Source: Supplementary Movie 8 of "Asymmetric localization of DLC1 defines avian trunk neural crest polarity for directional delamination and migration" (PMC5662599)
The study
The authors electroporate chick embryo neural tubes, culture them as explants on fibronectin, and film neural crest cells leaving them, to test how the small GTPase RHOA and the Rho GTPase-activating protein DLC1 relate to cell polarity and migration.

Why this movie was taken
It is the DLC1-overexpression condition of a set that also has vector control and dominant-negative DLC1. The cell carries a single-chain RHOA FRET biosensor; beads coated with the chemoattractant SDF-1 lie near the explant. Single panel, confocal, pseudocolour: FRET/CFP ratio, reporting RHOA activity (warmer colours presumably higher; no colour key in the two frames seen). Labels on some frames mark side A (facing SDF-1), side B (opposite) and an arrow for the SDF-1 direction; the labelled frames may be a held or repeated still. One image every 38 s for 1862 s (about 31 min); no printed clock. Scale bar unlabelled (50 µm in the matching figure).

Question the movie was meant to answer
With extra DLC1, what are the level and distribution of RHOA activity, and how do the cell's shape and position behave near an SDF-1 source?

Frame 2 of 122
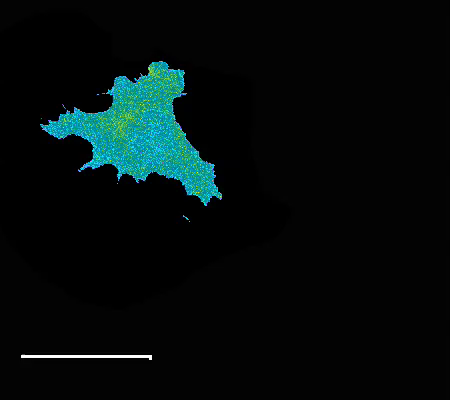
A trunk neural crest cell on fibronectin moves by protruding at one end, where RAC and CDC42 typically drive actin assembly, and contracting elsewhere through RHOA, ROCK and myosin II. RHOA works as a switch: exchange factors load it with GTP, and GAPs such as DLC1 speed GTP hydrolysis to turn it off. A cell that confines RHOA activity to one region can therefore keep a front and a rear, and SDF-1, sensed through CXCR4, can orient that axis. Here extra DLC1 tests what happens when the off-switch is abundant and perhaps no longer confined. The FRET/CFP ratio reports the balance of active RHOA.

At the start the cell is well spread and multipolar, with three broad arms, concave edges between them, and fine spikes that could be filopodia or retraction fibres. No single arm is a clear leading edge. RHOA activity is low to intermediate if the scale is conventional, and nearly even, with only slightly higher patches in the cell body and at the tip of one arm; isolated pixels along the thin margin are probably ratio noise. This fits RHOA being suppressed throughout, but one frame without the control cannot establish that, and the SDF-1 side is not marked here.

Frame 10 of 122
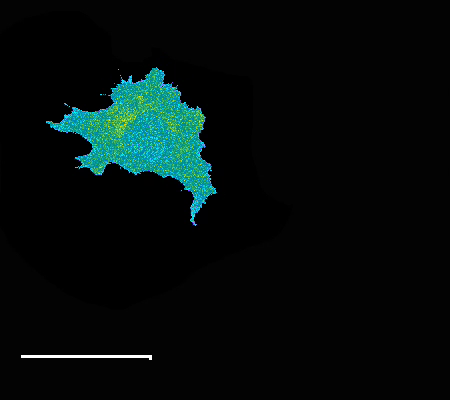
The cell is protruding from several flanks at once rather than settling on one front, as might be expected if excess DLC1 leaves RHOA unable to mark a lasting rear. Over a few minutes, new lamella bulges from the concave edge between the upper and lower arms and largely fills it. A lobe also pushes from the upper arm's base toward the side arm, then is taken back. On the opposite flank a short spike broadens into a small lobe, and beyond the lower arm a hair-thin process thickens until it merges into a tapered extension. That spike and thin process probably served as footholds for protrusion, whatever their origin. Meanwhile the upper arm loses its blunt shape and the side arm thins and draws back slightly, so some contraction or release persists.

RHOA activity stays low to intermediate overall. Its clearest local change is in the lobe at the upper arm's base: it climbs as the lobe stops growing, peaks as the lobe begins to draw back, then fades. That order would suit a brief RHOA-driven contraction. The new bulge does the reverse, briefly higher as it emerges and weaker as it spreads; in other cells RHOA is active in both protrusion and retraction (PMC4766498). A modest patch beside the side arm's base persists. No stable RHOA axis forms.

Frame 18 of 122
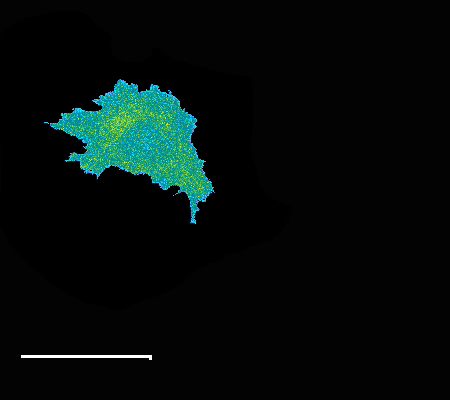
The cell now pulls in some edges while extending others, so its outline is remodelled with little net displacement. The upper arm shortens and flattens into a broad, ruffled margin, and lamella spreads from its shoulder toward the side arm. The bulge on the opposite flank, formed earlier, draws back and smooths, so it was not becoming a lasting front. The small lobe below the side arm swells into a rounded lamella, then shrinks to a ragged edge within a few minutes. The lower extension thins to a stalk while its tip hardly moves, as expected if cytoplasm withdraws from an end still adhering to fibronectin.

RHOA activity remains modest. The patch near the side arm's base persists beside a lower-ratio oval that is probably the nucleus, so it may be perinuclear rather than a rear signal. Activity also rises slightly in the lower arm above the stalk, after the stalk has thinned. That could reflect local contractility, but the change is small. Excess DLC1 has not abolished retraction, though retraction is not confined to one rear.

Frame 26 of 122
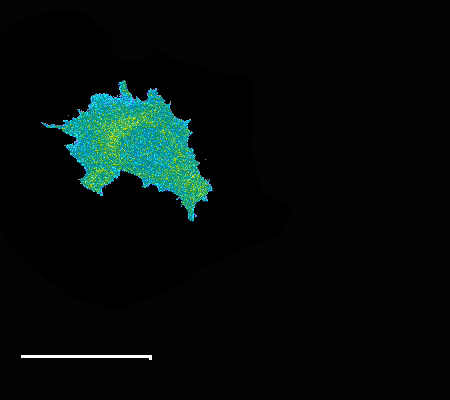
The cell is running local cycles of protrusion and withdrawal around its edge, without handing control to one front. Cytoplasm refills the lower stalk into a broad, blunt arm, which then narrows again over its nearly stationary tip. This supports the earlier reading that the tip stayed attached to fibronectin and served as a foothold. The lobe below the side arm pushes outward to a point, then shortens and rounds. Late in the interval, low-ratio lamella fills the cell's shoulder and the notch below the side arm, leaving the arm's end as a thin process.

RHOA activity rises in the lobe after its furthest extension, as it shortens, then eases. That order suits a brief RHOA-driven contraction, although thickness changes could also affect the ratio. The persistent patch now curves around the probable nucleus, strengthening the perinuclear interpretation. Residual RHOA activity therefore seems local and short-lived at the edge, with little net movement of the cell body.

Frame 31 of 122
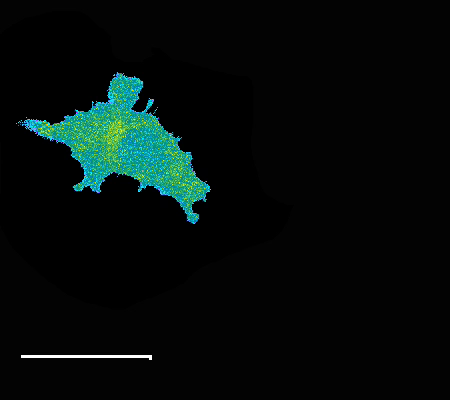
The cell now builds two separate protrusions within about three minutes, so it still has no single front. Its shoulder fills out beside the thin side process, then extends as a tapered arm well past the process's old tip. The short spike on the upper margin stays narrow until late, then swells into a broad lobe on a neck. Its rapid widening suggests new actin-driven lamella built on an existing foothold, although pressure-driven flow could contribute. The lobe below the side arm shrinks to two small prongs. At the same time the long flank opposite the side arm, between the upper and lower arms, draws in by roughly 6 µm on average, most near its upper end, leaving fine strands. That withdrawal may supply membrane and cytoplasm for the new arms.

RHOA activity rises modestly in the shoulder as it fills and extends, then sits behind the arm's low-ratio tip. The withdrawing flank stays close to the cell's average and the shrinking lobe shows no comparable rise, so edges can retract here without a visible RHOA peak and the earlier link between RHOA and retraction is not general. The patch beside the probable nucleus persists; the cell body moves only a few micrometres.

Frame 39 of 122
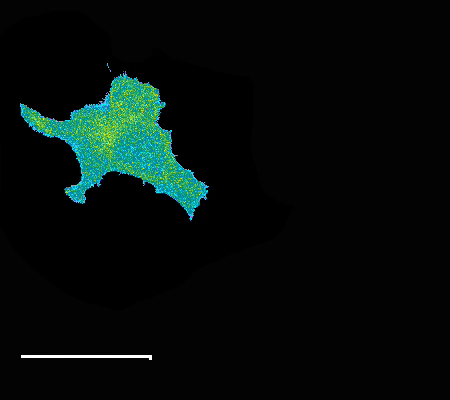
The cell is consolidating some of its new protrusions while still keeping several ends. The necked upper lobe widens quickly as lamella fills the gap beside it and absorbs the neighbouring thin process, giving a broad upper arm. Its outer limit hardly advances, so this is mostly sideways spreading, probably driven by actin assembly. The side arm first tapers, then thickens and swings its tip toward the upper arm. Of the two prongs on the flank below, one dwindles while the other becomes a small foot on a stalk. The lower arm's terminal knob shrinks to a point without its tip moving far. The long flank opposite the side arm continues to draw in, now mainly along its middle and lower stretch. Edges between these ends form smoother concave arcs, as expected when cortical tension pulls between adhesions, so some contractility probably remains.

RHOA activity rises in the upper arm as soon as the gap starts to fill and edges up a little more once widening slows; it also rises in the side arm's outer half as that thickens. Both regions may simply be thicker, and neither is retracting at this stage. The withdrawing flank is only marginally above the cell's average at most, so it is not a clear RHOA-marked rear. The juxtanuclear patch persists and the cell body shifts little.

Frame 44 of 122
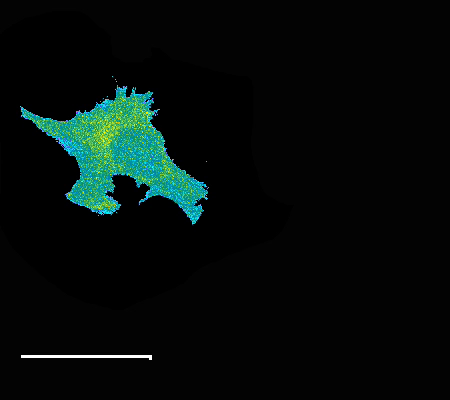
The cell is moving its spreading from the upper arm to the flank below the side arm, so the upper arm proves no more lasting than the earlier fronts. There the small stalked foot widens into a broad lamella, then pushes toward the lower arm, probably by actin assembly from an existing adhesion. The upper arm meanwhile withdraws by about 5 µm and leaves fine spikes, most simply read as retraction fibres still held on fibronectin. The side arm thins while its tip stays put, low-ratio lamella fills in beneath its base, and the lower arm's pointed tip broadens slightly. The flank opposite the side arm keeps receding slowly.

RHOA activity is low in the foot's new lamella at first, then climbs as spreading slows, most strongly at the advancing end. It therefore probably did not start the spreading; it could precede contraction there. The upper arm follows the same sequence one step further on: RHOA had risen after it spread, stays raised as it withdraws, and eases only slightly near the end. In fibroblasts, RHOA likewise falls during growth-factor-driven protrusion, returns as the edge stalls and stays on through retraction (PMC4766498), although thickening cytoplasm could give a similar rise here. The juxtanuclear patch persists, and the cell body hardly moves.

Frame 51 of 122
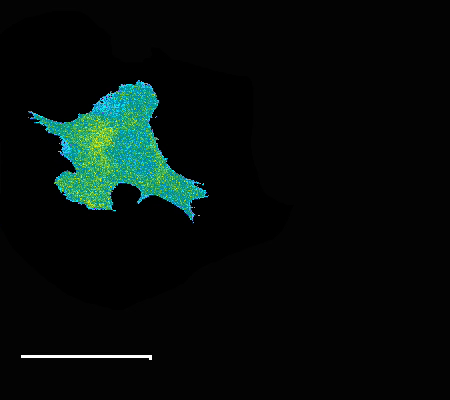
The cell is re-opening the upper arm it had just withdrawn, so spreading moved away from there only briefly. The spiky margin first draws back further, leaving fine processes that fit retraction fibres. Low-ratio lamella then grows from the shoulder beside it, rises into a lobe and sweeps sideways to absorb the remaining prong, making a rounded arm. Its low ratio fits actin-driven spreading with little active RHOA, although thin cytoplasm could also contribute.

The foot below the side arm reverses direction: its end nearest the lower arm, where RHOA had risen, rounds and retreats slightly, while its opposite edge expands outward. That order supports the earlier suggestion that the rise could precede contraction, but the retreat is small and the raised ratio also spreads through the growing foot. The side arm's end pulls back late, leaving thin strands, and the lower arm's tip narrows with little movement.

No single front has become established, but one edge has behaved consistently: the flank between the upper and lower arms has receded almost continuously since about 5 min, by some 18 µm in all. Its RHOA activity stays close to the cell's average, so it is a slow withdrawing side without a RHOA-marked rear. The nucleus and its persistent bright patch have crept away from it, by little in this interval but roughly 10 µm over the movie.

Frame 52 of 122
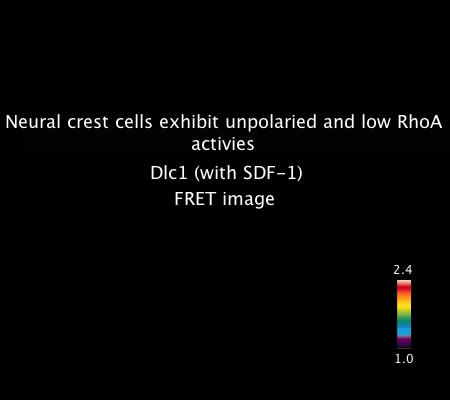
The cell has not died or detached: a caption card replaces it, so there is no new cell behaviour to interpret. The preceding frames already span the stated 31 minutes. The cell's last recorded state is multipolar, and its centre has moved only about 12 µm (taking the bar as 50 µm), against about 40 µm for the cell in the companion vector-control movie.

The card's key runs from 1.0 to 2.4 and confirms that warmer means a higher FRET/CFP ratio. Read against it, most of the cell lay at roughly 1.4-1.65, new lamella near the low end and the juxtanuclear patch at about 1.6-1.7. These are ratios, not absolute amounts of active RHOA.

The authors' caption calls RHOA activity low and unpolarized. The lack of polarity is clear beside the vector-control cell, shown on the same key: that cell holds a high-ratio zone of about 2.1 behind its nucleus and a front near 1.3-1.4, while this cell has no such zone. "Low" is less simple, because the two cells' average ratios are similar, about 1.5. What is missing is the high rear domain, and this cell's edges are not lower than the control's front. Abundant DLC1 probably prevents RHOA from building up in one place, but one cell of each kind cannot prove it.

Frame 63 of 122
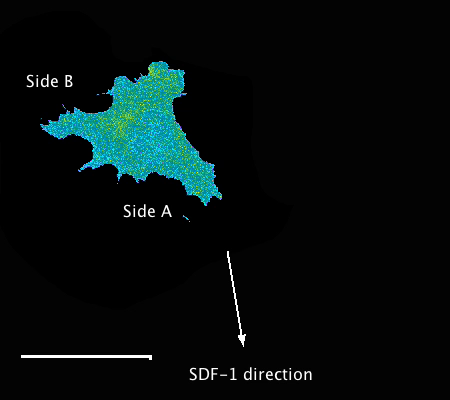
The cell has not returned to an earlier state: this labelled view is the opening image again, with the same three arms, lower-flank spikes and thin process just beyond the lower arm. It therefore adds orientation, not a later time point.

The lower arm and the flank below the side arm face SDF-1 (side A), while the upper and side arms lie toward side B. The earlier behaviour can now be read against that axis. The side A flank repeatedly spread and shrank but ended about 14 µm further out, the lower arm's tip stayed fixed after its early extension, and side B kept protruding too. The flank that steadily withdrew lies alongside the axis, so the cell's 12 µm drift went mostly across it, with about 6 µm toward SDF-1. The vector-control cell moved about 36 µm toward its source. SDF-1 thus did not establish one lasting front in this cell, though a weak bias is possible.

RHOA activity shows no lasting A-B difference: side B is about 3% higher in this opening view, and the sign changes later. In the vector control the rear third is about 25-30% above the front third throughout. The juxtanuclear patch sits toward side B, but slightly raised ratios also occur in the upper and lower arm ends. Excess DLC1 probably keeps RHOA from concentrating in a side B rear, though weak SDF-1 sensing could contribute.

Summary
A migrating neural crest cell typically needs protrusion at one end and RHOA-driven contraction elsewhere. DLC1 switches RHOA off by speeding GTP hydrolysis. With excess DLC1, this cell kept protruding and retracting but set up no lasting front and no RHOA-marked rear. It began with three arms (0 min, frame 2). By about 10 min (frame 18) one side B arm had shortened, and the side A arm had thinned to a stalk. By 18-23 min the cell had extended the other side B arm and rebuilt the first (frames 31-39). At 24-27 min spreading moved to the side A flank, and by 31 min the side B arm had re-opened (frames 44-51). Several new lamellae started at a low ratio and rose as spreading slowed, sometimes before retracting, which fits RHOA returning at stalled edges (as in fibroblasts, PMC4766498) but also thickening.

One edge was consistent: the flank between the upper and lower arms receded about 18 µm from 5 to 30 min (frames 10-49, taking the bar as 50 µm). The cell's centre drifted about 12 µm away from it, mostly across the SDF-1 direction.

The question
Largely answered for distribution, partly for level. RHOA activity is mostly at ratios of about 1.4-1.65 on the 1.0-2.4 key (frame 52), with no sustained A-B difference (within about 5%, sign changing; sides marked in frame 63). The vector-control cell (Supplementary Movie 7, same key) has a rear third 25-30% above its front third and moves about 36 µm toward SDF-1, against about 6 µm here. The two cells' average ratios are similar, near 1.5: the DLC1 cell lacks the control's zone of about 2.1 rather than being lower everywhere. In fibroblasts DLC1 overexpression lowers RHOA globally (PMC13068432). The dominant-negative DLC1 cell needs a key reaching 7.2 and is high without a clear, lasting rear. This fits DLC1 preventing a rear from building up, but it is one cell per condition, and ratios from different cells may not be strictly comparable. One cell over 31 min cannot exclude weak chemotaxis.

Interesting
1. A higher-ratio patch (about 1.6-1.7) stays beside the probable nucleus and moves with it (frames 2-51). The vector-control cell has a much hotter patch in a similar place, but behind the nucleus; here it ends up lateral to the nucleus, on the side the cell drifts toward. It could be the remnant of the same RHOA pool on internal membranes, or a thickness or background effect. The patch is clear; its cause is uncertain. Test with Golgi and centrosome markers and an unresponsive sensor.

2. The receding flank withdraws at about 0.7 µm/min with RHOA near the cell average (frames 10-49). It may be pulled in by protrusions elsewhere, or by contraction needing little RHOA. I am confident of the withdrawal, not of the cause. Test with myosin imaging and ROCK inhibition.

3. The side A arm's tip stays within about 3 µm from about 3 to 31 min while the arm thins and refills (frames 7, 18, 39, 51). Low RHOA may slow adhesion release. I am fairly confident of the anchoring only. Test by imaging paxillin with and without DLC1.

4. The cell's mean ratio rises from 1.47 to 1.54 (frames 2-51), and the nuclear region rises similarly. That makes an optical cause such as CFP bleaching plausible, although the vector-control cell shows no such rise. RHOA may instead partly recover. My confidence is low. Test with a non-responsive sensor under identical illumination.

